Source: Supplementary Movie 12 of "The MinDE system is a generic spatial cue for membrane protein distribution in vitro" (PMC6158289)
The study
The authors work without cells. They put purified E. coli MinD and MinE, with ATP, on a flat supported lipid bilayer and film the membrane by confocal fluorescence microscopy, together with other membrane-attached molecules. MinD is an ATPase that binds membrane when it carries ATP; MinE stimulates its ATPase activity and so its detachment.

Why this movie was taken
It is part of the tests with DNA tethered to the membrane, here a longer piece than the short fragments also used. Linear 300 bp lambda DNA carries Cy5 at one end and biotin at the other, which holds it to unlabelled streptavidin on biotinylated lipids. Left panel, green: EGFP-MinD (30% of 1 µM MinD; 1 µM MinE is unlabelled). Right panel, cyan: the Cy5-labelled DNA in the same field. Brighter means more labelled molecule. The printed clock runs from 0 to 1911 s over 345 frames, about 5.6 s apart if evenly spaced. Scale bars probably 50 µm, as in the matching figure.

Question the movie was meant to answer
How are MinD and the tethered DNA each distributed on the membrane over time, and is there any relation between the two?

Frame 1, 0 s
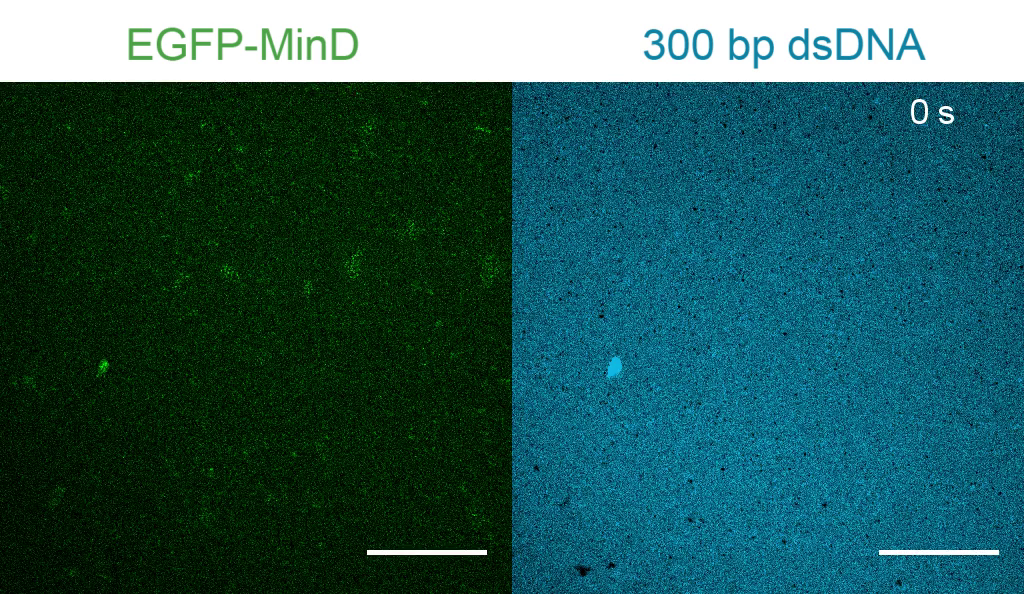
The Min system is a self-organising ATPase cycle, rebuilt here from MinD, MinE, ATP and a membrane. In earlier work, ATP-bound MinD dimerises, inserts its amphipathic helices into the bilayer, and cooperatively recruits more MinD as well as MinE. MinE then triggers hydrolysis, and MinD detaches, exchanges nucleotide in solution and can rebind elsewhere. In E. coli this drives pole-to-pole oscillation that keeps division at midcell; on flat bilayers it usually produces travelling waves. The 300 bp DNA is a passenger, held by biotin to streptavidin on lipids and presumably able to diffuse with them. The experiment asks whether MinD's comings and goings redistribute it.

At clock 0, MinD has not yet organised: the membrane carries a weak, nearly even signal with a few speckled patches several micrometres across. These may be early MinD clusters, though a single frame cannot exclude material drifting near the membrane. The DNA already coats the bilayer almost uniformly. On average it is about 4% dimmer under the MinD patches than beside them, which hints that the patches sit on membrane irregularities that hold MinD and carry fewer tethers. The DNA layer's small dark spots are probably membrane defects or places lacking tethers. One clump is bright in both channels, most likely a lipid or protein aggregate, so it says little about coupling. This even DNA layer is the baseline for later frames.

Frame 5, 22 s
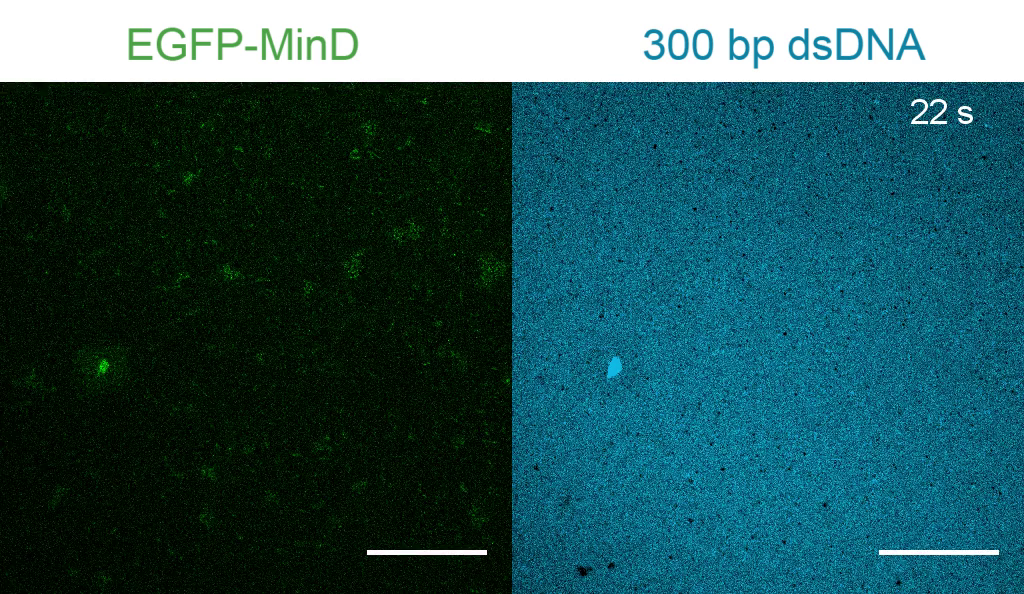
MinD leaves most of the membrane almost in unison, then begins to return at one site. The aggregate is slightly ahead in both steps. A faint MinD-poor rim, about 15 µm across, is distinct around it by 11 s while the rest of the layer is only turning mottled; the layer has largely gone by 16 s. Known MinE-stimulated ATP hydrolysis is the likely cause, releasing MinD to recharge in solution; in other reconstitutions, such field-wide cycles often precede waves. The DNA signal does not fall, which argues against focus loss.

By 22 s a faint MinD halo, roughly 20 µm across, surrounds the aggregate. MinD probably rebinds there first because it also left there first, so the clump runs a few seconds ahead of the field. The speckled patches stay in place throughout, which makes drifting material unlikely; they are probably MinD held at membrane irregularities.

The DNA shows no redistribution within the field, but its signal rises by nearly 2% almost everywhere as MinD leaves. Sideways displacement cannot easily raise a whole field at once, so this may be a change in the dye's surroundings or height, or in illumination.

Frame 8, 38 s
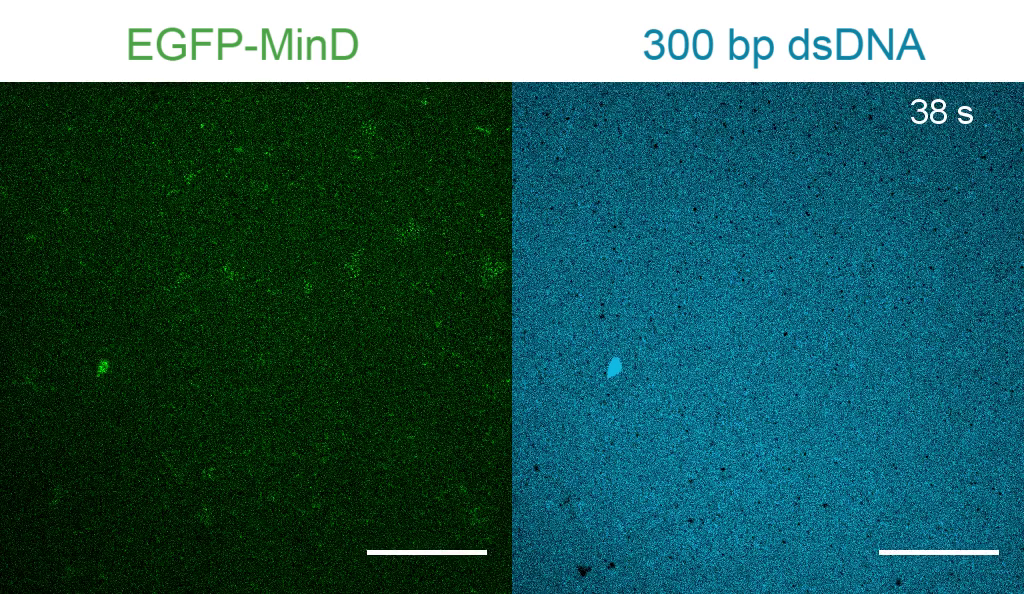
MinD reloads onto the membrane almost everywhere at once, completing one field-wide release-and-rebinding cycle in roughly half a minute. Most of the weak layer is back by 27 s, except for a few dim gaps about 10 µm across. These fill by 33 s, and the layer then stays nearly even to 38 s. MinD released earlier has probably exchanged ADP for ATP in the buffer and reattached wherever MinE had thinned out; the late gaps may be places where MinE lingered, but MinE is unlabelled.

The halo around the aggregate merges into this general rise without spreading as a front, so the clump shifts the timing of its own surroundings but does not yet pace the field. Most speckled patches persist through both release and reloading, which suggests a MinD pool largely outside the cycle; a few fainter ones stood out only while the layer was gone.

The tethered DNA stays even, with no counterpart to the late gaps: at this low MinD density, neither loss nor return visibly shifts it sideways. Its slight field-wide gain begins to subside as MinD returns.

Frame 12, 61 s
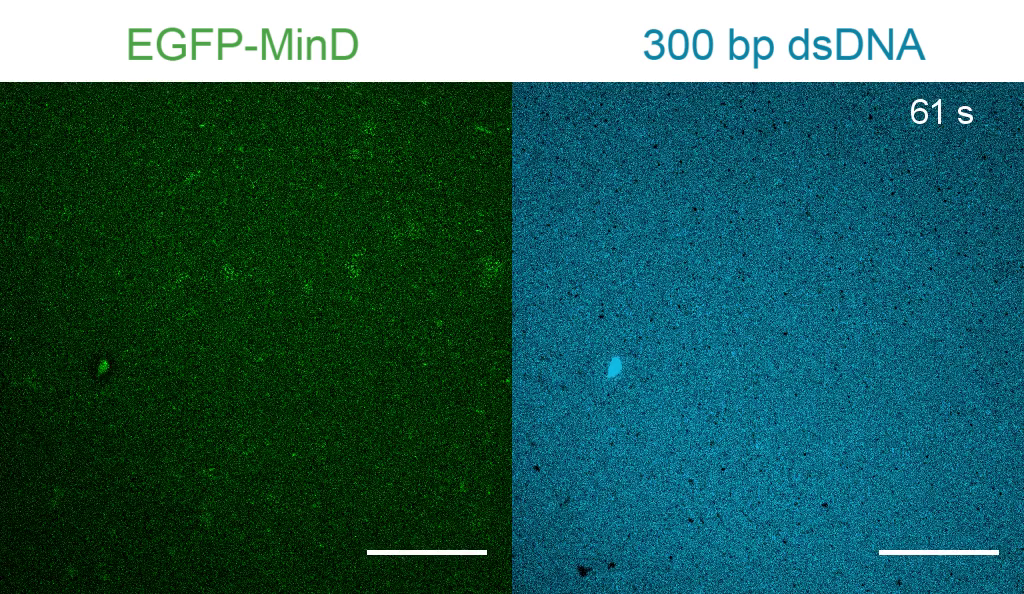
MinD keeps accumulating on the membrane through most of this interval, then starts to leave around the aggregate. From 44 s the layer brightens slightly and evenly, with no front, as expected if binding still outpaces MinE-stimulated release. By 61 s a narrow MinD-poor ring, roughly 10 µm across, surrounds the clump, which was not evident at 55 s. The membrane there also lost and regained MinD first in the previous cycle, so it probably runs slightly ahead, reaching the MinE level that triggers detachment sooner. That makes the clump a candidate local pacemaker, though one frame cannot show whether the release will spread.

The speckled patches look fainter only because the layer around them fills; their extra MinD stays constant, as expected for a pool that does not take part in the cycle.

The tethered DNA shows no matching ring, so there is still no visible sideways coupling at this density. Its small field-wide rise of the first cycle has gone by the time MinD has rebuilt.

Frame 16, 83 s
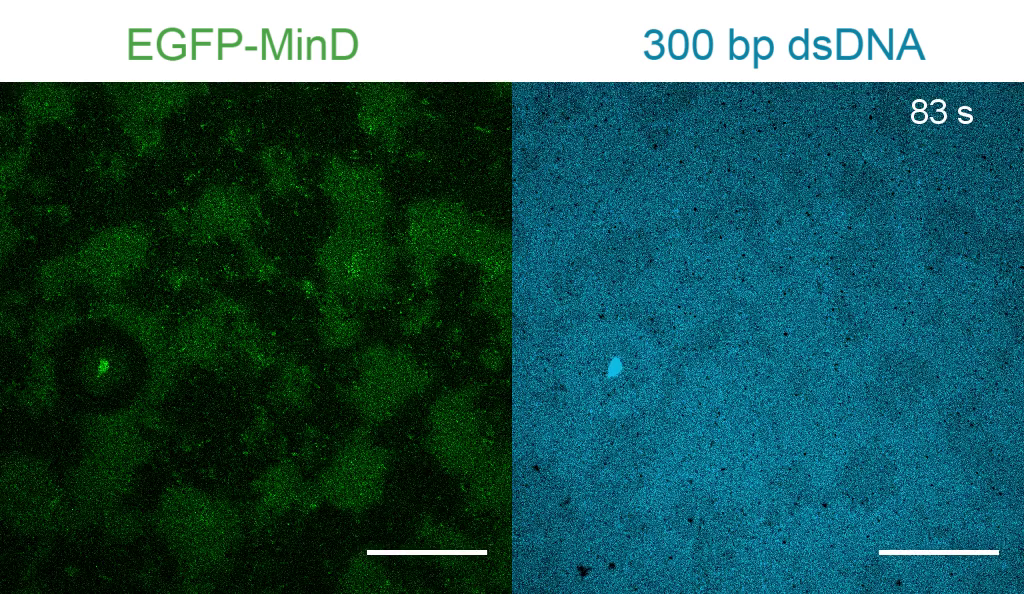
MinD now leaves the membrane in two ways: as a front spreading from the aggregate, and in many separate patches that open ahead of it. The MinD-poor ring widens from about 10 to nearly 40 µm across by 83 s, its edge advancing roughly 0.6 µm/s, while faint MinD returns beside the clump. So the clump acts as a local pacemaker. Elsewhere, scattered gaps at 77 s become broad clearings by 83 s, leaving MinD islands about 20–40 µm wide. MinE probably reaches its release threshold at different times across the layer, so the field is losing the synchrony of the first cycle.

The DNA now shows its first changing spatial relation to MinD: it is slightly brighter around the clump from 72–77 s, and by 83 s dimmer under several islands. This opposite pattern argues against signal bleed-through. MinD, perhaps with MinE, may crowd the mobile tethers into cleared membrane, but the contrast is weak and this remains a guess.

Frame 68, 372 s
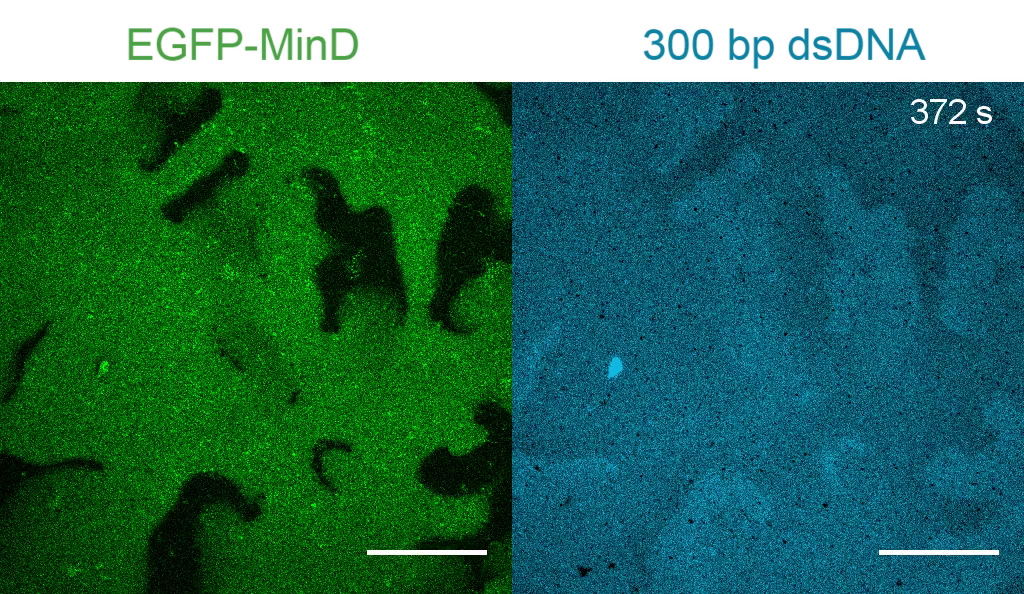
MinD has built a much denser layer than at 83 s, and the disordered release has become repeated waves of detachment, each cycle taking roughly 80 s. The switch begins out of phase: by 94–105 s MinD refills the cleared membrane while the leftover islands release in turn, becoming holes in a full layer. These late spots lag in following cycles, so neighbouring regions no longer release together. From about 128, 210 and 300 s, release again opens around the aggregate, which still paces its neighbourhood. In the last of these a small ring becomes a clearing about 90 µm wide by 311 s, partly by merging with neighbouring gaps; its far edge then advances at only about 0.4 µm/s, so the fast phase is probably near-simultaneous release rather than a travelling front. MinD-poor arcs also reopen at nearly the same places at 289 and 372 s, perhaps through residual MinE. Release edges are sharp and refilling behind them is gradual, as expected if MinE detaches MinD abruptly. Meeting fronts merge and disappear, probably because freshly reloaded membrane is briefly refractory.

The tethered DNA is now consistently brighter in the MinD-poor areas and follows them as they move, strengthening the earlier exclusion guess. The contrast is modest, so MinD displaces only part of it. The DNA's overall dimming could be bleaching.

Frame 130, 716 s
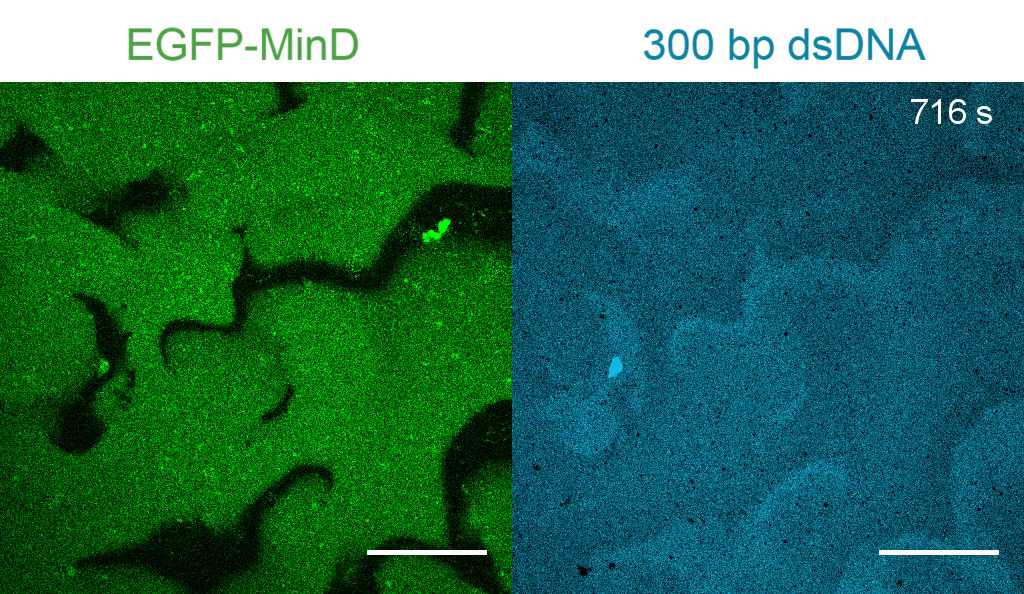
MinD has progressed from patchy clearings to connected travelling waves: rather than separate blobs, the MinD-poor membrane at 716 s forms winding bands, often 8–10 µm wide, between dense regions. One arched release front advances about 33 µm between 666 and 716 s, roughly 0.7 µm/s, while MinD refills gradually behind it. Its shape nearly recurs 83 s after 633 s, so the period has held, probably because local MinD and MinE levels carry the pattern from cycle to cycle. Several bands have curled free ends, suggesting spiral-like waves, though full rotation is not established.

The original clump still opens its own MinD-poor rings near 389 and 461 s, but by 616–640 s and again at 711 s bands arriving from either side meet there, so it no longer leads its surroundings. A new bright MinD deposit appears abruptly near 433 s and persists as waves pass. It has no DNA excess at first but is about 6–8% brighter in DNA from roughly 470–500 s, suggesting aggregated MinD outside the cycle that slowly traps some DNA.

The DNA follows the MinD-poor bands, fades behind them, and is dimmest in the dense MinD just ahead. It keeps falling, by roughly 10%, while MinD there is already at its plateau. So MinD density alone does not set it: displacement may be slow, or MinE, which in other reconstitutions accumulates toward the wave's rear (PMC6803595), may add to crowding.

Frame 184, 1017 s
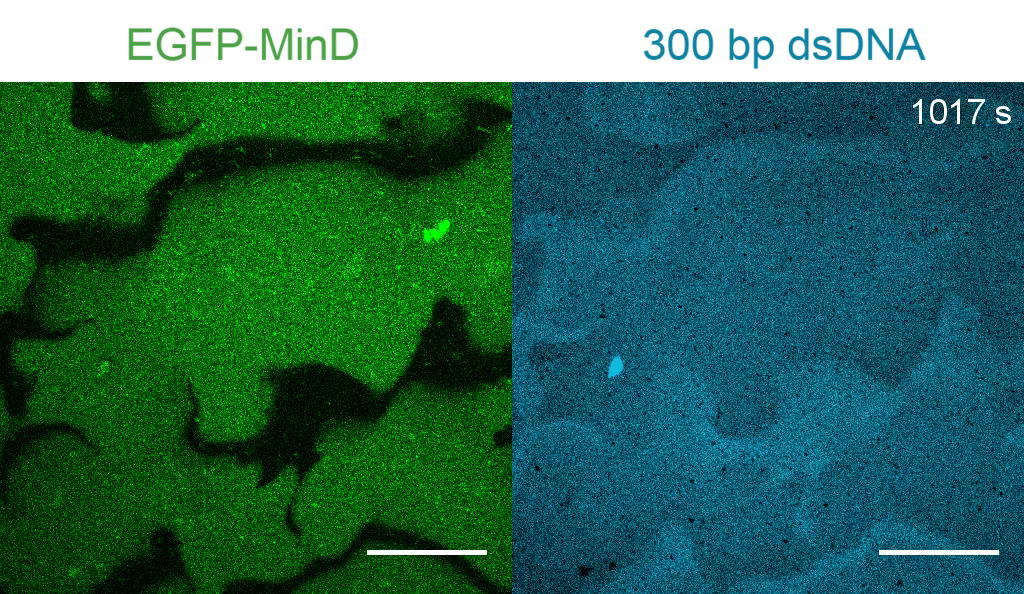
MinD keeps its travelling-wave cycle, with a period still near 84 s: the two main MinD-poor bands at 933 s have close counterparts at 1017 s, though smaller branches differ. Over this cycle the central release front advances unevenly. Between 955 and 978 s it gains about 40 µm (nearly 2 µm/s) as membrane ahead of it clears, then it slows to about 0.7 µm/s. MinD there is probably already close to the MinE-triggered release threshold, so a large patch detaches nearly together. The band then narrows as rebinding catches up from behind. A small separate clearing at 978 s likewise grows and joins the next front by 1017 s.

Beside the original clump, a hooked MinD-poor band closes on itself and by 950 s forms a clearing about 35 µm across that takes in the clump. Its far edge then leaves as a crescent and joins the central front by 983 s. The clump region thus takes up release from a neighbouring band and passes it on, which is more than a local disturbance.

The DNA drops sharply at release edges and is notably dim in a dense MinD peninsula flanked by cleared membrane, supporting exclusion by the dense layer. Its contrast remains modest, with no obvious build-up since 716 s, consistent with reversible redistribution each cycle.

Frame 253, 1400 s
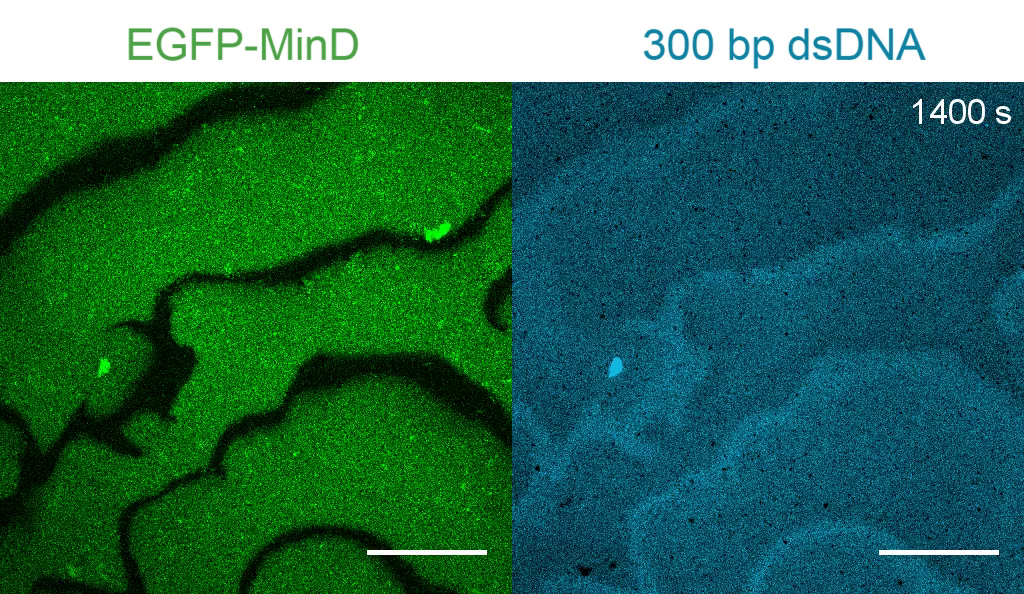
MinD's release waves have become more coordinated: the irregular, branching clearings of 1017 s have given way to long, roughly parallel MinD-poor bands, mostly under 10 µm wide, travelling the same way. The pattern at 1317 s nearly recurs at 1400 s, so the 83 s period holds. One front covers about 60 µm in that time at a steady 0.7 µm/s, without the earlier surge. Probably each passing wave resets the MinD and MinE on neighbouring membrane, so regions release in sequence and large patches detach together less often.

The exception lies beside the original clump, where MinD clears once every cycle, near 1039, 1128, 1211, 1294 and 1378 s. In the last cycle the front breaks there after 1328 s, leaving a curled free end; the clearing opens around the clump at 1378 s and joins that end by 1400 s. This recurring break is spiral-like, perhaps pinned by the clump, though full rotation is still not clear.

The DNA now forms correspondingly narrow bright bands, each fading behind the front as MinD reloads. Its contrast stays modest, supporting partial, reversible exclusion with no clear net transport.

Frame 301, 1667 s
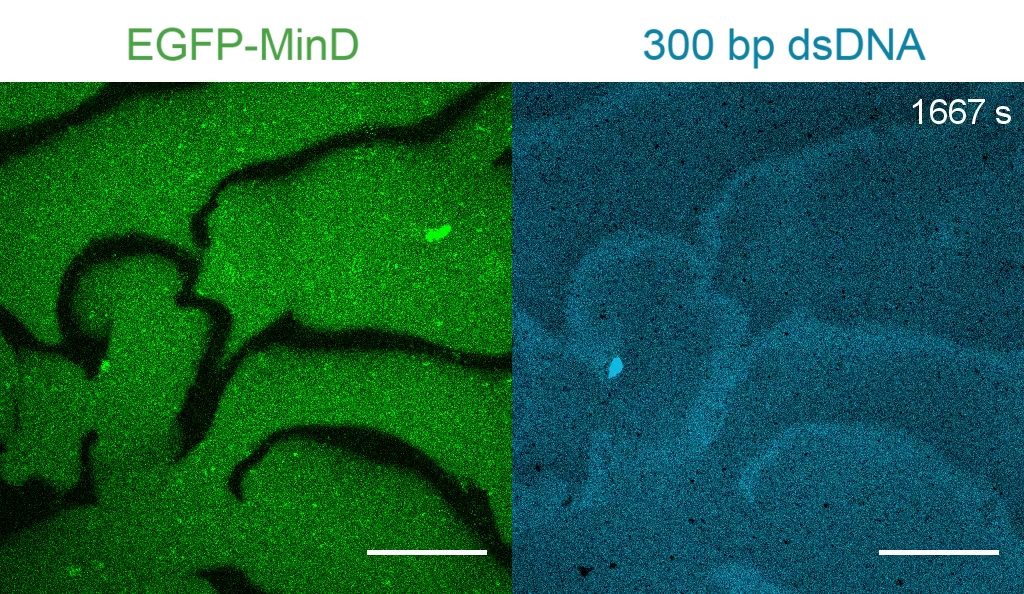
MinD sends out a release wave from the original clump within the cycle, and its period has shortened from about 83 to about 76 s. The pattern seen near 1584–1589 s largely recurs at 1667 s. At 1606 s MinD clears in a small ring around the clump. By 1617 s this is a crescent on one side, and by 1667 s its growing arm has curled over to the opposite side and joined neighbouring bands. This strengthens the spiral idea, though one turn does not prove sustained rotation. The clump probably disturbs local MinD–MinE balance. The shorter period may come from spiral-like sources taking over the field, or from a slow change in active MinD and MinE; the movie does not decide.

Where bands meet, MinD refills the junction by 1617 s, leaving a new curled free end. The nearby front widens at 1617–1622 s and covers roughly 80 µm in 83 s, with a burst near 1.8 µm/s, so patchwise release persists in places.

The DNA follows even the new crescent, brightening where MinD leaves and fading as it reloads. Contrast remains modest, supporting reversible exclusion without clear accumulation.

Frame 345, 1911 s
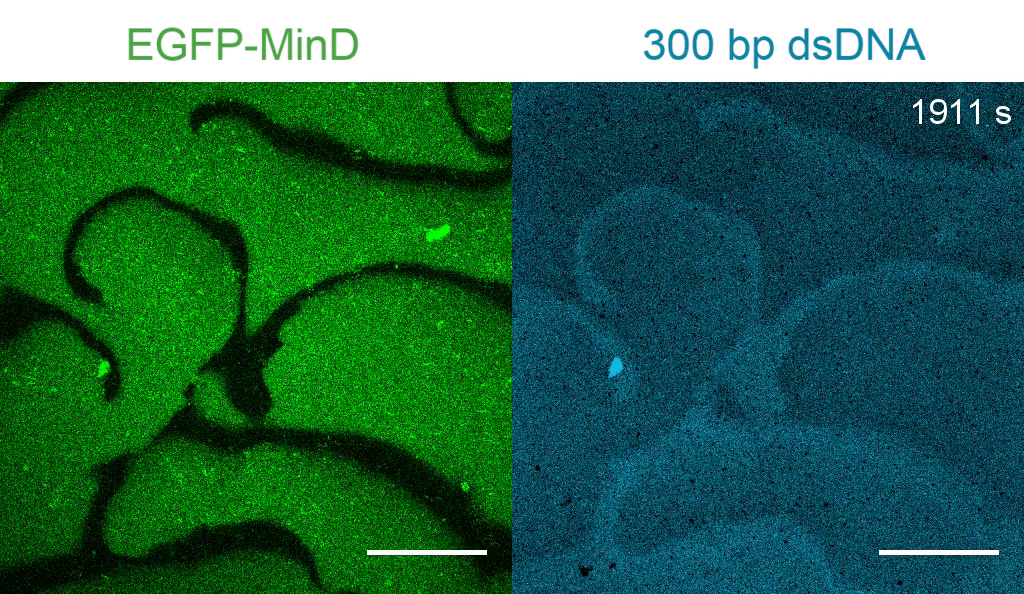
MinD sustains its release waves to the end, with a period of about 76–79 s: the loop beside the clump, the central junction and the distant free end at 1828 s have counterparts at 1911 s. I can now follow a wave tip through most of a turn. MinD clears in a crescent on one side of the clump at 1839 s; by 1861 s its tip hooks over, and by 1911 s it has curled round to the opposite side. This strengthens the spiral reading, but breaking and rejoining arms make the rotation irregular, perhaps because the clump disturbs MinD–MinE balance.

Elsewhere fronts advance at about 0.7–0.9 µm/s. Between 1900 and 1911 s, the loop and its neighbour meet and open a clearing over 20 µm wide, probably because MinD between them was already near its release threshold.

The DNA brightens in this new clearing and along the bands, and stays dimmer under dense MinD. The opposition thus persists to the end, supporting partial, largely reversible displacement. Averaged over whole cycles, the DNA varies by only a few percent across the field and is slightly low in the loop beside the clump; weak net displacement and uneven bleaching could both explain that. Crowding remains the likely, untested mechanism.

